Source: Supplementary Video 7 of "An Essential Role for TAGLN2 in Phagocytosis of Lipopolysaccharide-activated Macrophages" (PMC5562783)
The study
The authors compare macrophages from wild-type and TAGLN2-knockout mice, at rest or activated with bacterial lipopolysaccharide (LPS), and test what TAGLN2 does in actin organisation, cell-edge movement and uptake of particles.

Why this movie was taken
It is the knockout half of a pair; Video 6 is the wild-type counterpart. Thioglycollate-elicited peritoneal macrophages from TAGLN2-/- mice were treated with LPS (1 µg/mL) for 24 h, serum-starved for 3 h and stimulated with the chemoattractant fMLP (200 nM). This is label-free transmitted light with no fluorescent marker: the figure legend and methods say DIC, the video caption says phase contrast. Images were taken every 10 s for 10 min. No clock, label or scale bar is visible in the first and last frames. The file opens on a wide view and ends on a closer view with different black borders; whether this is an enlargement of the same cell and time is not stated. When fMLP was added relative to the first frame is also not stated.

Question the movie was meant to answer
How do the edge and surface of an LPS-treated macrophage lacking TAGLN2 behave over time under fMLP stimulation?

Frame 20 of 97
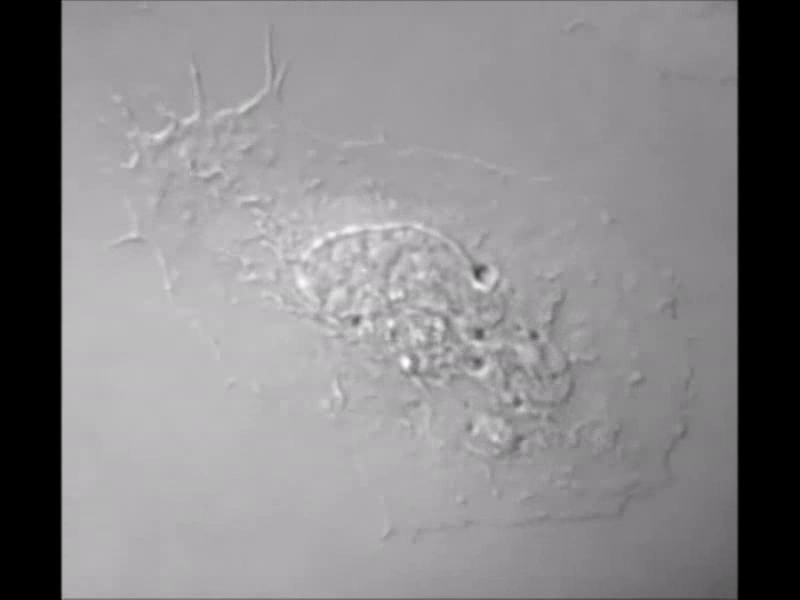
This is a single peritoneal macrophage, a phagocyte that crawls and engulfs by remodelling the actin beneath its membrane. In macrophages generally, fMLP binds formyl-peptide receptors, whose Gi, PI3K and Rac signalling drives branched actin assembly into lamellipodia and ruffles, while bundled filaments support spikes, and myosin contraction and filament turnover pull the edge back. LPS normally raises TAGLN2 in macrophages. In other work it stabilises and weakly bundles filaments, opposes cofilin in vitro (less clearly in cells), and blocks Arp2/3 branching (PMC8060441, PMC5883021). Its loss could therefore weaken filaments or free more branching, so the movie asks how well an LPS-activated edge can extend, hold and fold without it.

The macrophage is already widely spread and elongated, as expected after a day of LPS. Its organelles are packed into a thick central body holding vesicles or vacuoles and a smooth-rimmed dome, perhaps the nuclear region. Around this lies a lamella so thin that it gives almost no relief contrast, and its margin shows only as faint, broken lines. Short ridges on the upper surface are probably small ruffles or membrane folds. At one end, thicker ridges carry long, branched spikes, which could be growing protrusions or retraction fibres left by a withdrawing edge. One frame cannot separate these, nor attribute any feature to TAGLN2 loss.

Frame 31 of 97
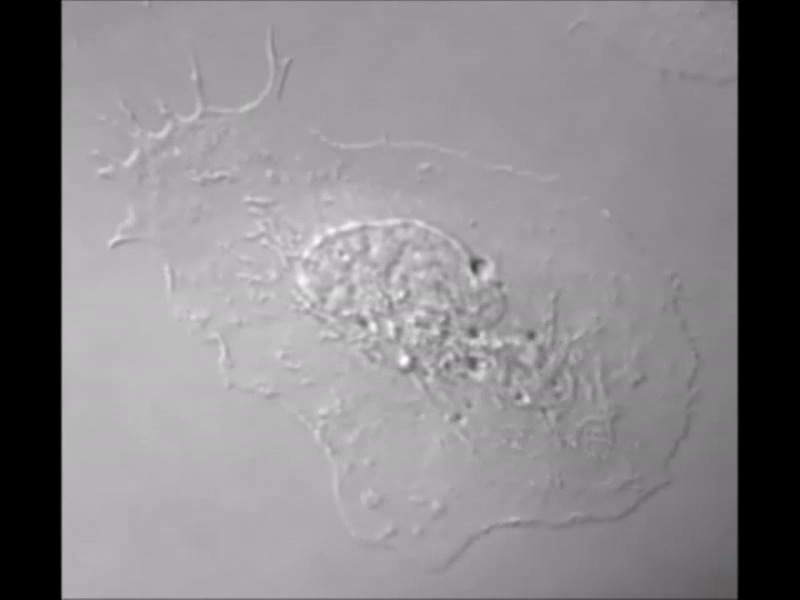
The macrophage is now pushing out a broad lamellipodium from the flank opposite its spiky end, so a cell lacking TAGLN2 can still extend its edge here. A straight, angular margin first rounds, then bulges into a lobe that is still advancing, while the neighbouring margin moves little. Localised branched actin assembly against the membrane probably drives this. The timing of fMLP addition is unknown, so the lobe could be a response to it or spontaneous.

Behind the lobe, a rounded, granular mass beside the central body vanishes early, leaving thin radial streaks in a flatter lamella. It may have been a fold or vacuole that collapsed, or organelles drawn inward. The outline is also more continuous, suggesting a thicker rim, though focus could contribute.

At the spiky end, the tallest spikes stay put while the edge between them smooths into shallow arcs, as if tensioned between attachment points. Small neighbouring tips move outward, so this end is not simply retracting.

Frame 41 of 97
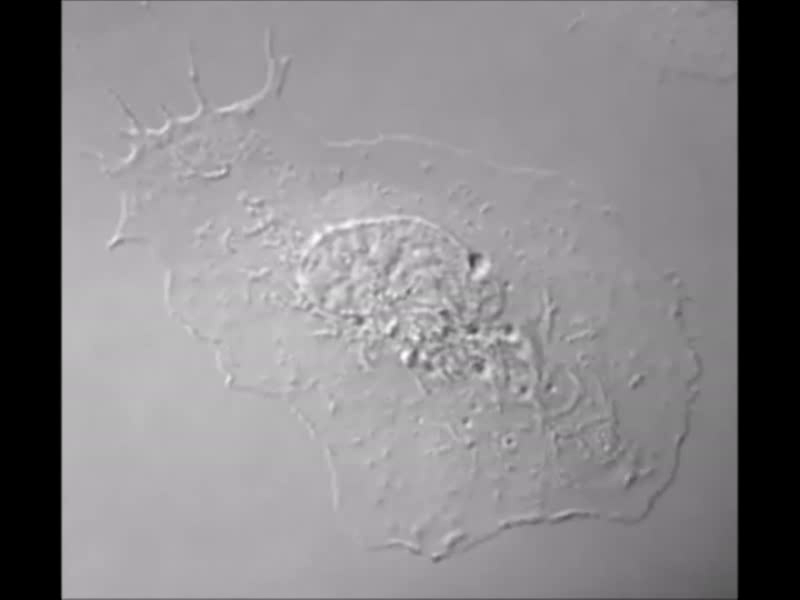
The lobe has stopped gaining ground, and its edge is now folding instead of advancing. Its tip advances until just after the interval begins, then draws back by about a third of the distance it had gained and thickens into short, raised ridges, which appear partway through the interval and persist. This looks like ruffling: probably actin assembly continues where adhesion to the substrate is weak, so membrane lifts while retrograde flow or contraction pulls it inward. The corner at the far end of the lower margin still creeps outward, so protrusion is locally regulated. Without TAGLN2 this edge can both extend and ruffle, though how well it holds needs the wild-type comparison.

Behind the lobe, streaks running from the central body give way to scattered granules and a small ring-shaped vesicle. Organelles may be spreading along microtubules into the lamella, and the ring could be a macropinosome, but no ruffle is seen closing to form it. A focus shift could also reveal some of these granules.

At the spiky end, the tall spikes remain fixed while one smaller spike becomes longer and clearer. That favours stable anchorage with little net retraction.

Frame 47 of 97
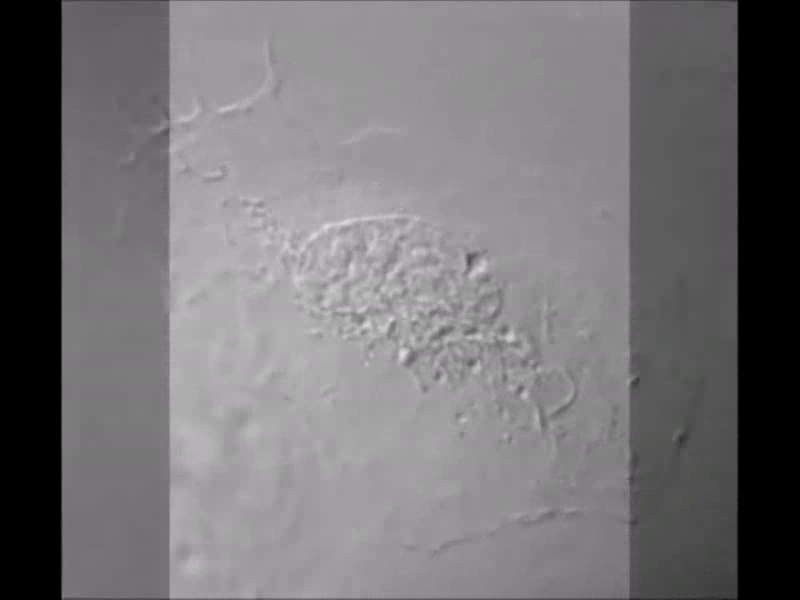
The macrophage is holding most of its spread area while a fold beside its organelle-rich body closes into a loop. Its margin fades because the film is dissolving into an enlarged replay of the same cell, not because the lamella is withdrawing. The tall spikes and the margin facing away from them keep their places as they dim. The ridged front of the lobe slips back a little further, so inward flow or contraction probably still outpaces assembly there, but the edge does not collapse or leave new fibres behind.

The curved fold at the end of the organelle-rich body becomes angular and joins a neighbouring ridge, outlining a nearly closed patch. The incoming picture has no structure at that place, so the loop belongs to the cell. It could be a membrane ridge pulled taut or a large vacuole, although a fluid-filled vacuole would tend to stay round. The soft mounds emerging over the lower lamella are folds from the opening of the recording, enlarged in the incoming view, so they are not evidence of new ruffles.

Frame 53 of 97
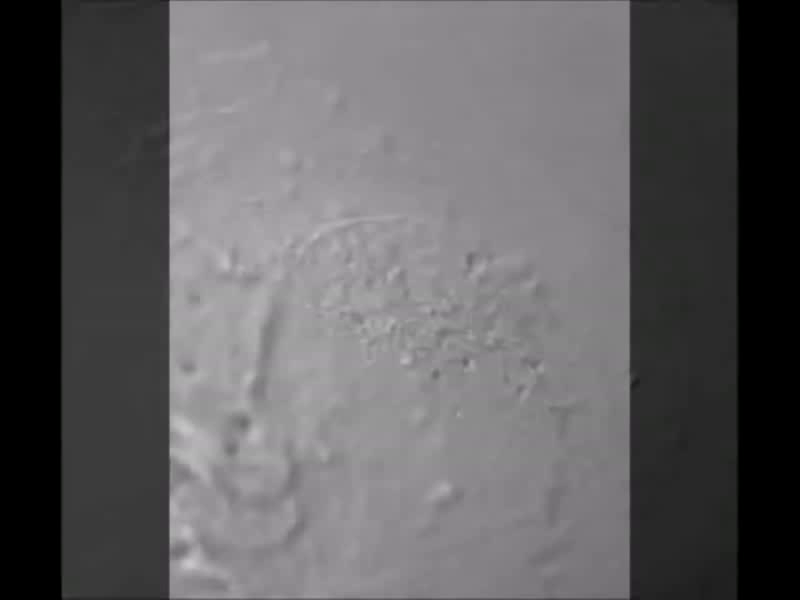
The view dissolving in shows the same macrophage again, about 2.2 times larger and from the start of its recording, so its thick relief comes from magnification and is not a new burst of ruffling. It covers one end of the organelle-rich body with the adjoining lamella and margin, and leaves out the lobe and most of the spiky end. The curved, nested folds, the long ridge and the small bumps were all present, smaller, when the film opened. They are probably dorsal ruffles, where actin assembly lifts membrane off the surface, although the smooth rounded outlines could also be membrane cups or large vacuoles. The ridge goes from gently bowed to straighter. It also straightened in the first showing, so this is probably real remodelling or tension and not only the picture fading in.

In the outgoing view, the loop beside the organelle-rich body collapses within a single new image, leaving short fragments while nearby organelles stay sharp. A fold that lost its actin support or its tension would fit, as would a collapsed vacuole. The body itself fades in place without contracting, so this is not rounding up or lysis. No further retraction or protrusion of the margin can be read.

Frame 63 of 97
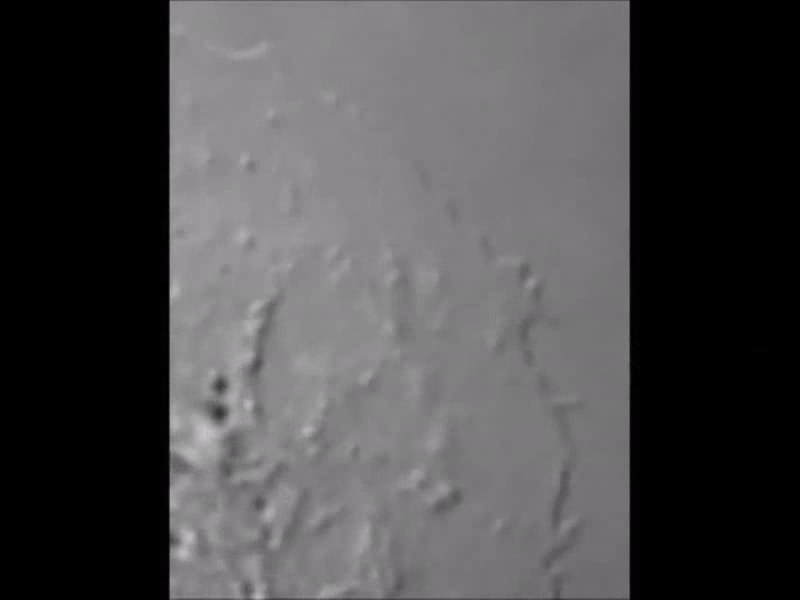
The macrophage, now seen only in the enlarged replay, is rapidly reworking its upper surface beside the organelle-rich body while its outer margin here stays put. This repeats the stretch of recording that led up to the lobe, which lies outside the enlarged field. The long ridge kinks into a zigzag, then becomes a shorter, knobbly row. The smooth nested folds keep their outlines at first, then break up within a few frames into short ridges and granules, the lower fold before the upper. That weakens the idea that they are stable vacuoles and favours dorsal folds. Local actin disassembly combined with contraction probably lets them buckle and collapse. Cups closing into macropinosomes would be an alternative, but no clear new vacuole replaces them.

Small ridges also appear across the lamella, though sharper focus may reveal some. The margin and its short side spur barely move, suggesting the edge remains anchored. Less stable filaments without TAGLN2 could make folds short-lived, but only the wild-type comparison could show that.

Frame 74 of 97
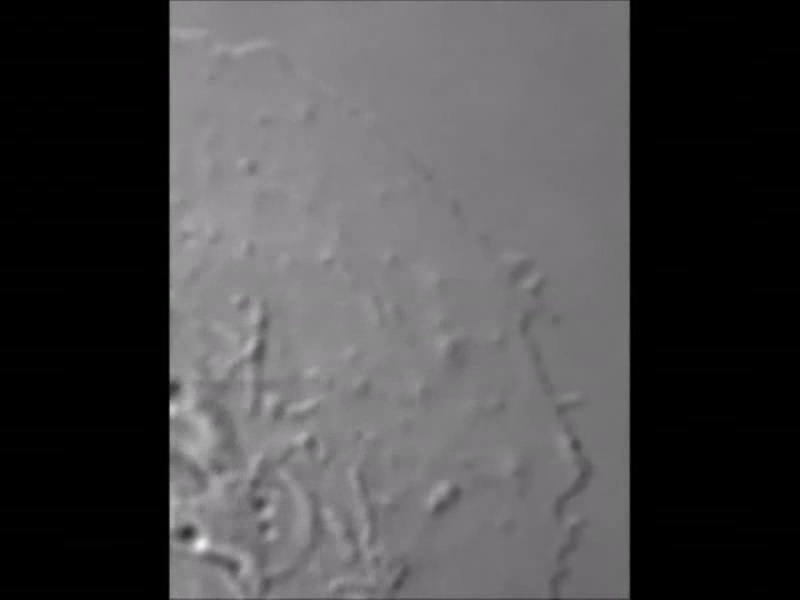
The macrophage is gathering folds beside its cell body while its outer lamella flattens. This replays the images in which the lobe grew on another flank, so one cell is protruding in one place while it folds in another. The earlier knobbly row in mid-lamella briefly joins into a strand, then breaks up from its outer end. Meanwhile, long ridges and a curved fold form beside the organelle-rich region and persist to the end of the interval. Retrograde actin flow and myosin contraction probably gather membrane here, though local actin assembly could also raise it. Not every fold is short-lived, which weakens my suggestion that TAGLN2 loss makes them so. The long straight ridge survives too, but forks.

Two dark granules beside the body become one and shift inward, perhaps vesicles clustering or fusing; one could also have left focus. A smooth dome then becomes clearer there. It lies well away from the large smooth-rimmed dome taken earlier as the possible nucleus, so a large vacuole or a thick fold is more likely.

The margin is no longer static everywhere: below the fixed spur it bulges into an angular corner, while the stretch above straightens, suggesting local protrusion between anchored points. Elsewhere it holds, with no general retraction.

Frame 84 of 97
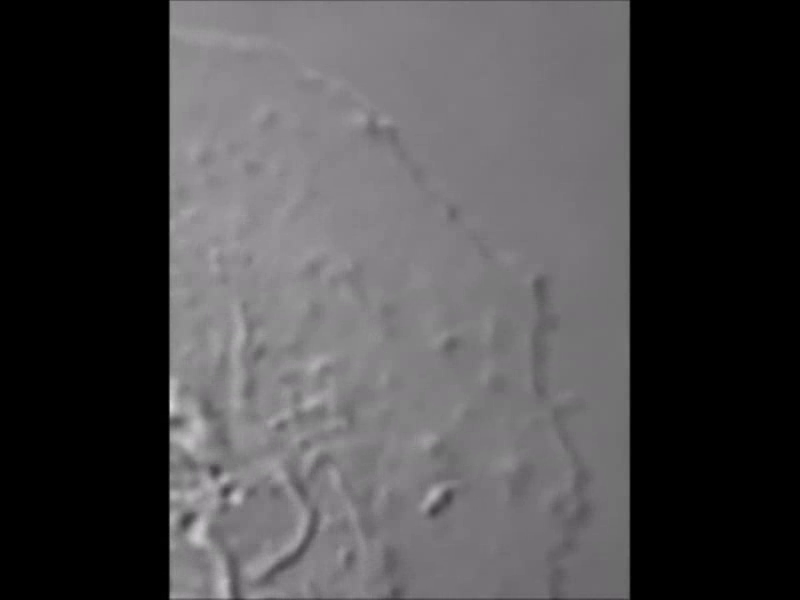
The macrophage is reshaping its folds while its margin shifts only locally. Beside the cell body, the smooth curved fold becomes angular and links with a neighbouring ridge, outlining a flat, polygonal patch, while dark granules near it shift toward the organelle-rich region. This is the loop seen closing at lower magnification as the dissolve began, so it is one event shown twice. A fluid-filled vacuole would tend to round up, so straight sides favour an actin-supported fold pulled taut, probably by contraction.

In mid-lamella, short folds lengthen into roughly parallel ridges, then fragment into a mesh of smaller ones. The long ridge first beads, then smooths into a single thinner line in place. Folding therefore also renews locally, so a simple gathering toward the body does not explain it all.

At the margin, the notch above the fixed spur fills and straightens into a thicker rim, while the angular corner below softens. Far above the spur, the thin edge creeps outward. Local actin-driven protrusion balanced by tension could explain these changes. This edge still extends and holds without TAGLN2; whether it does so less well needs the wild-type comparison.

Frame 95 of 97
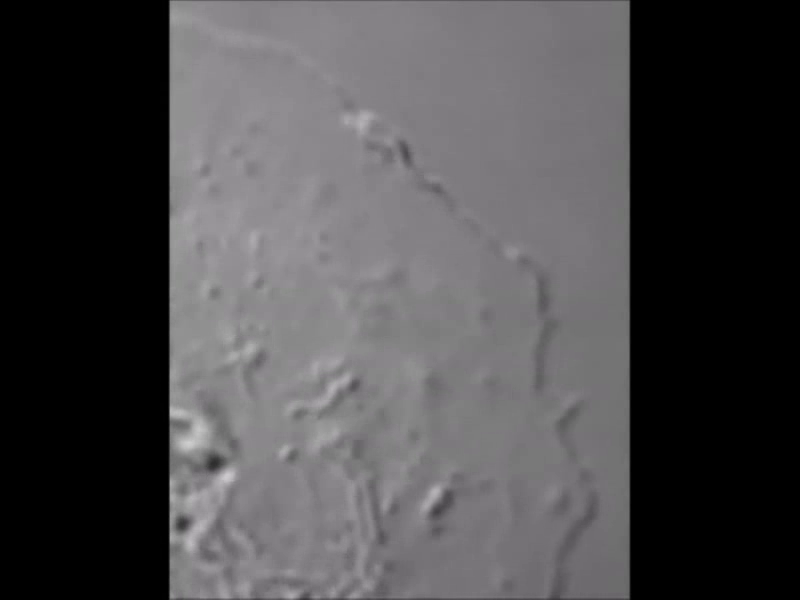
The macrophage keeps dismantling and rebuilding its dorsal folds while its margin stays extended. The thick fold bounding the polygonal patch beside the cell body collapses abruptly early on, leaving fragments. This is the loop's disappearance seen during the dissolve, now enlarged, and a nearby oval granule stays sharp in place, so it is not simply lost focus. Local actin disassembly or release of tension would fit, though a flattened vacuole could also collapse this way. The images after this point are new or were nearly hidden by the dissolve. Two parallel ridges form along the patch's outer side, while the mid-lamella mesh gathers into one wavy ridge. The long straight ridge, my example of a durable fold, lasts most of the interval, then breaks into a small knobbly cluster.

At the margin above the spur, the thin edge curls into an arched ruffle that becomes nested and then compacts into a knot. Actin-driven lifting followed by inward pulling is likely; no internalised vacuole is evident. The spur thickens and tilts and the corner below sharpens again, without broad retraction. So without TAGLN2 the edge can still ruffle and hold here, but whether it does so less effectively needs the wild-type movie.

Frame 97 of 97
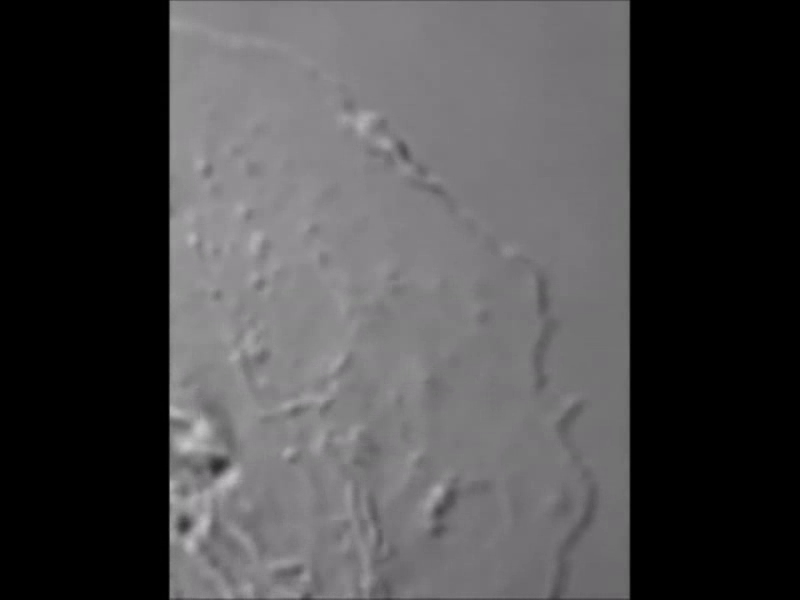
The macrophage ends the movie still refolding its upper surface over a lamella that stays spread. The wavy mid-lamella ridge thins and straightens into a shallow arc slightly nearer the cell body, and with a fainter line on its body-facing side it now partly frames a flat patch. Contraction pulling a slack fold taut would fit, as would partial disassembly of its actin, and the shift is too small to establish retrograde flow. The paired ridges beside the older patch and the knobbly cluster persist, so folds here turn over at different rates.

At the margin, the knot left by the arched ruffle spreads along the edge without an obvious vacuole forming, so uptake remains unsupported. The spur holds and the corner below it rounds slightly. More granules stand out in the lamella, but focus could explain them.

In this one cell, shown at two magnifications, loss of TAGLN2 has not abolished protrusion, ruffling or spreading. Whether it weakens or shortens them can be judged only against wild type.

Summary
An LPS-activated macrophage moves and folds its edge by balancing branched actin assembly against adhesion, contraction and filament turnover. This film shows one TAGLN2-knockout macrophage twice: first whole, then one side enlarged about 2.2 times, with each enlarged frame repeating the image about 38 frames earlier. Times are frame numbers; only about two thirds of frames bring a new image, so they cannot be turned into minutes. At frame 20 the cell is already widely spread, with a thin lamella and long spikes at one end. One flank then advances as a lobe that peaks around 31–33, gives back about a third of its gain by 41, and raises ridges that look like ruffles while the spikes stay put. Over the same recording, the enlarged side keeps remodelling its upper surface. Nested folds break up by 63, as the lobe starts; new folds form by 74, while it grows; and one tightens into a polygonal loop by 84 and collapses by 87. That closure and collapse also appear in the whole-cell view (42–48), so they are one event. Near the end (87–97) a marginal ruffle rises, compacts and spreads along the edge. The margin shows only local bulging and straightening here, probably because adhesions hold it.

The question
Partly answered. This macrophage's edge is locally active and broadly stable: it extends a lobe, partly withdraws and ruffles it, and fills or bulges over short stretches without general retraction. Its upper surface changes faster, with folds that form, straighten, fragment and collapse at different rates. Protrusion, ruffling and spreading therefore do not strictly require TAGLN2. The wild-type cell in Video 6 looks different: layered, partly ring-shaped ruffles occupy long stretches of its margin through most of the film. At one relief threshold, raised folds cover about 15–24% of its outer band, against 10–17% here (frames 20–41). Scaled to each cell's own organelle relief, the figures are about 10–19% and 2–4%. This fits reports that TAGLN2 increases ruffling in phagocytes (PMC8060441), but it is one cell per genotype, and focus and contrast differ, so it is a hint and not a test. Nor can the movie show an fMLP response, because the time of addition is unknown. Actin itself is unlabelled.

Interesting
1. The tall spikes (20–47) and the side spur (63–97) hold position while the margin between or beside them changes, although the spur tilts and thickens late. They may sit on long-lived adhesions that confine protrusion. Moderately sure of the stability, unsure of the cause. Test with paxillin imaging or interference reflection, then sever a spike by laser and look for recoil.

2. An oval body in the lamella stays almost in place (60–97), wandering less than 2% of the enlarged view's width while folds nearby turn over. It could be anchored to the underside, so that it escapes retrograde flow, or be debris stuck to the dish. Sure that it persists, unsure of its identity. Test with TIRF imaging of labelled actin and vinculin, plus a membrane dye.

3. Folds collapse or compact without a clear vacuole appearing (57–63, 85–97), whereas small rings persist behind the ruffles of the wild-type cell late in Video 6. Ruffles lacking TAGLN2 might fail to close into macropinosomes, or might simply be too few. Low confidence, since small vacuoles could be missed and the rings could be something else. Test with fluorescent dextran and a PIP3 reporter in both genotypes, with TAGLN2 re-expression as a rescue.

